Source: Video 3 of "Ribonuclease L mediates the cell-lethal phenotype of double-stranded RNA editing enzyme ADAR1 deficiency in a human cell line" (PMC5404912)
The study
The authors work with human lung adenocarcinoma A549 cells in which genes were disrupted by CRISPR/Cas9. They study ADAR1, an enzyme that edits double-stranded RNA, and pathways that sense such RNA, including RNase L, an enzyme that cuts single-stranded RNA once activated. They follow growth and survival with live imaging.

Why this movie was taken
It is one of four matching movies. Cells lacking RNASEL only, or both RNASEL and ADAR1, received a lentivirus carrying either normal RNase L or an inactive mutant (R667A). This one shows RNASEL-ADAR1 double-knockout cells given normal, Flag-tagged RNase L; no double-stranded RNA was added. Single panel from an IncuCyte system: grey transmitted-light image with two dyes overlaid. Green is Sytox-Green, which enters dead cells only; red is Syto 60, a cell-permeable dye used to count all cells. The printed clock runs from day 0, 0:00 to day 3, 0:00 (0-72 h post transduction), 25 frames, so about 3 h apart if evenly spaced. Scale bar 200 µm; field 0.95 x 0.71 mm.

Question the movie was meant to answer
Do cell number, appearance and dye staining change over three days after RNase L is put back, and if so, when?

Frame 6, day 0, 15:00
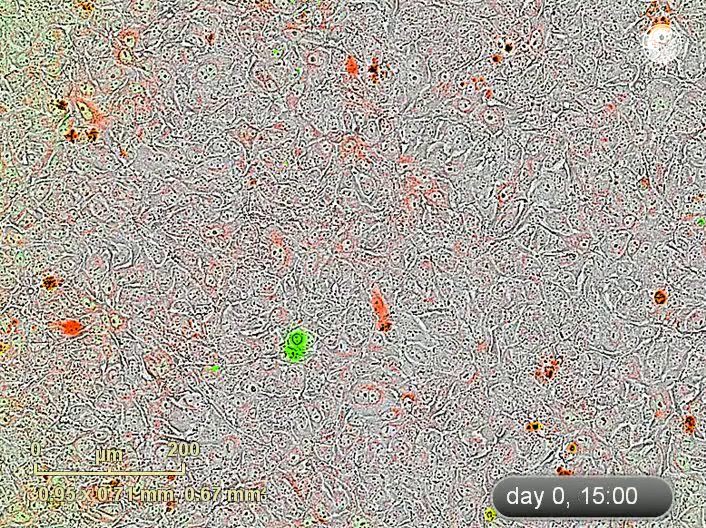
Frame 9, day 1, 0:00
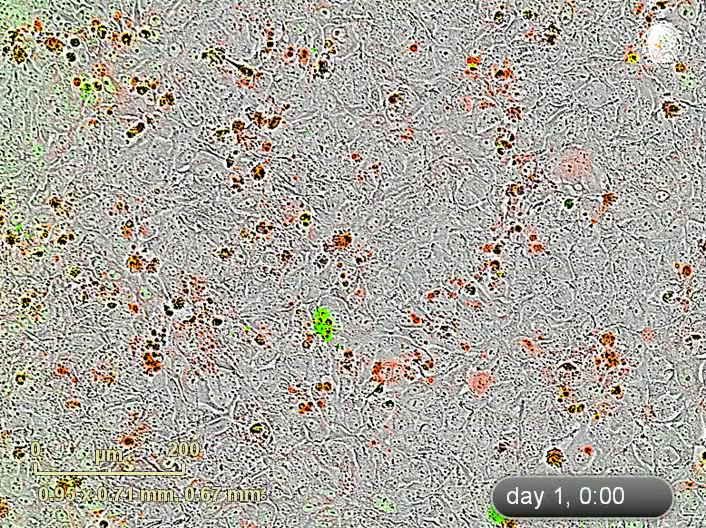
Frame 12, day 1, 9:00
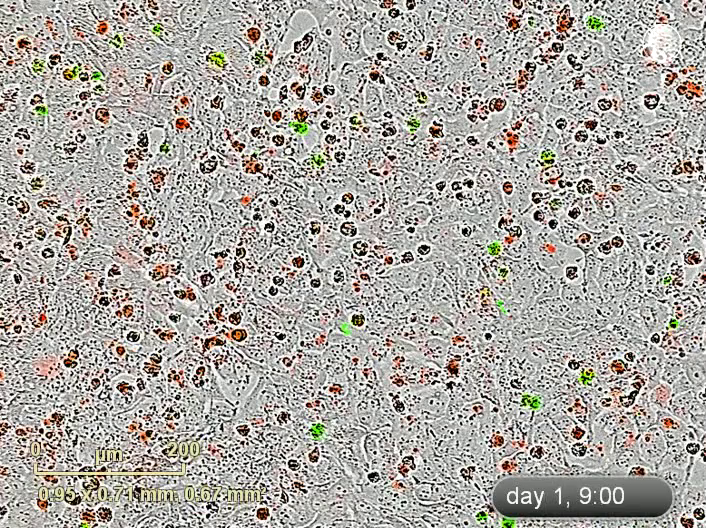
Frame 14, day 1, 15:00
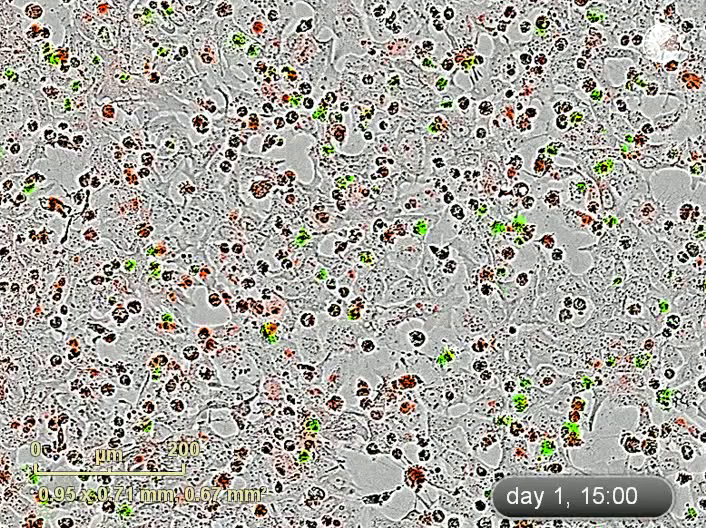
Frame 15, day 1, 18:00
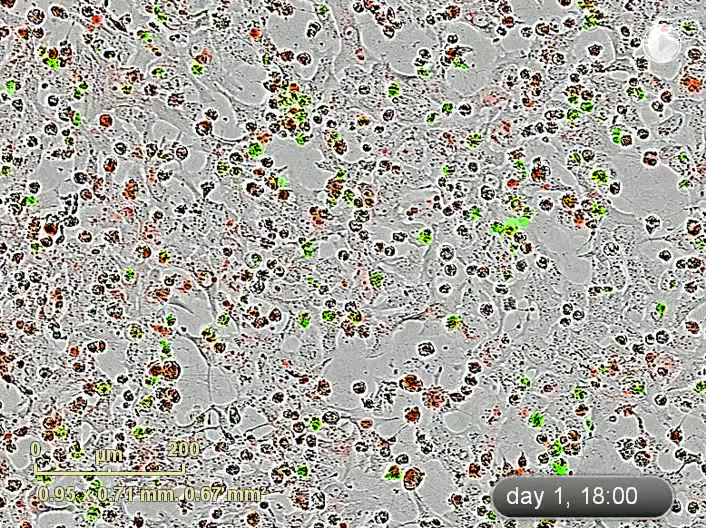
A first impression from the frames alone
Death changes form: early fragmentation, then rounding as whole cells. Frames: from 15 to 24 h dying cells leave clusters of small Syto 60-rich bodies. Few are added between 24 and 27 h, then from 30 h most new dying cells appear as whole, discrete, rounded bodies. Inference: there may be two death programmes or two cell populations, for example early high-dose cells that fragment by apoptosis, and later cells too depleted of protein or ATP to fragment. Late rounding might instead be loss of adhesion. The notes treat death as one staggered process, so the switch is unexplained.

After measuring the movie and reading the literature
Early deaths look fragmented, later ones often whole
When RNase L is restored to human lung cancer cells lacking RNASEL and ADAR1, the first dead material (15-27 h) is mostly clusters of small fragments, and from 30 h many whole rounded bodies join it; this is a shift in the mixture seen in one field, and whether cells die in two different ways is untested.

Restoring active RNase L to A549 cells lacking RNASEL and ADAR1 kills nearly the whole sheet in three days. The first reader saw the look of dying cells switch part-way. The decisive tests, caspase signal and images minutes apart, cannot be run here, and no single death could be followed: raw frames correlate at 0.03-0.07, and only 20-40% of bodies are re-found per step.

What is seen: from 15 to 27 h, clusters of small, dark, red-stained bodies lie in an intact sheet. At 30 h many separate round bodies of whole-cell size appear. Scored round bodies are 14 of 106 at 24 h, 15 of 108 at 27 h, 48 of 176 at 30 h and 60 of 213 at 33 h. The rise in large bodies at 30 h holds at all nine thresholds, and no such step occurs in 3 of 3 other movies, where few cells die.

What narrows it: 12 of 38 bodies are already round at 18 h, and most scored bodies at 30 h are not round, though splitting of rounded cells inflates that. Among bodies without a previous partner, the large share is as high at 18 h as at 30 h. Of the 33 extra round bodies at 30 h, 18 lie in one sixth of the field. So this is a local, partial shift in mixture, not a whole-field switch. Redness is no help, since Syto 60 fades across the field.

What it means is untested. Two programmes are possible but not favoured. Video 4, the same cells with inactive RNase L, shows fragment clusters beside whole round Sytox-positive bodies (by eye), so neither form needs active RNase L. I favour one staggered, probably apoptotic death, with brief stages missed at 3 h spacing and remains shaped by surroundings. The test of the surroundings part was mixed: round bodies were nearer to gaps than other bodies at 30, 39 and 45 h, but not at 33 or 36 h, and the 30 h result rests on one gap. I lowered that account accordingly.

The source paper reports death kinetics, not form, in the passages read; Figure 4c stays high until about 24 h and falls from about 27-30 h. The nearest opened paper, PMC11251458, already links RNase L to blebbing and caspase-3 cleavage. What remains new is a mixture shift in one field: of modest interest, and probably ordinary.

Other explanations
1. Two death programmes or two populations (about 15%). For: pause at 24-27 h, then a step at 30 h, robust to threshold; step absent in 3 of 3 other movies. Against: large-body share among unmatched bodies is as high at 18 h as at 30 h; forms overlap; fragment clusters occur with inactive RNase L; no marker.
2. Local burst (about 15%): one patch of neighbours dies together at about 30 h and is caught in the rounded stage. For: 18 of 33 extra round bodies fall in one sixth of the field. Against: the other sixths also rise by 33 h. Compatible with the best explanation.
3. Loss of adhesion before death (about 15%). For: many rounds are Sytox-negative when first seen and gaps open later. Against: early apoptosis is also Sytox-negative; gap association is inconsistent.
4. Display, dye fading or focus (about 5% as main cause). They alter colour and count swings but do not create round bodies plain in the transmitted image.

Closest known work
Nearest opened: PMC11251458 (passages). RNase L activation gives blebbing and caspase-3 cleavage via ZAKα. Same: RNase L death with apoptotic shape. Different: MCF10A cells, 2-5A trigger, no change of form with time in the passages read. Left as new: only the mixture shift in one field.
PMC5404912 (opened): same movie; kinetics only.
PMC6842983 (opened): lung cancer cells, actinomycin D, RNase L to caspase-3, ROCK-1 and blebbing; no time change in the passages read.
PMC8177694 (opened): RNase L responses vary between cells and over time; no notable apoptosis before 12 h after poly(I:C); about mRNA export.
PMC8087448 (opened): ROCK1 cleavage needed for forceful contraction and blebbing, so form can vary within apoptosis; no RNase L.
PMC12401683 (abstract opening only): apoptotic cells break into bodies or go on to lysis.

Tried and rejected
Gap association: mixed; failed at 33 and 36 h, so the loosening-sheet account was lowered. The detector finds no gap at 21 and 27 h, one patch at 24 and 30 h, and 0% in the two controls tested.
Field split: showed the 30 h step is mostly in one sixth of the field; the first reader's "whole field" was narrowed.
Multi-scale blobs: dominated by texture inside rounded bodies; not used.
Clustered red fragments: found 0 clustered bodies at 21-27 h in the main movie, where clusters are plain to the eye, and was swamped by live red cells in controls; failed its positive control.
Nearest-neighbour distance: closer than random at 21-24 h (24.4 vs 35.6 px; 21.5 vs 27.5), not at 27 h (26.2 vs 26.4), closer at 30 h (17.7 vs 20.6), not from 33 h; suggestive only.
Empty area: sees gaps only from 39 h.
Body tracking: too sparse for fates.

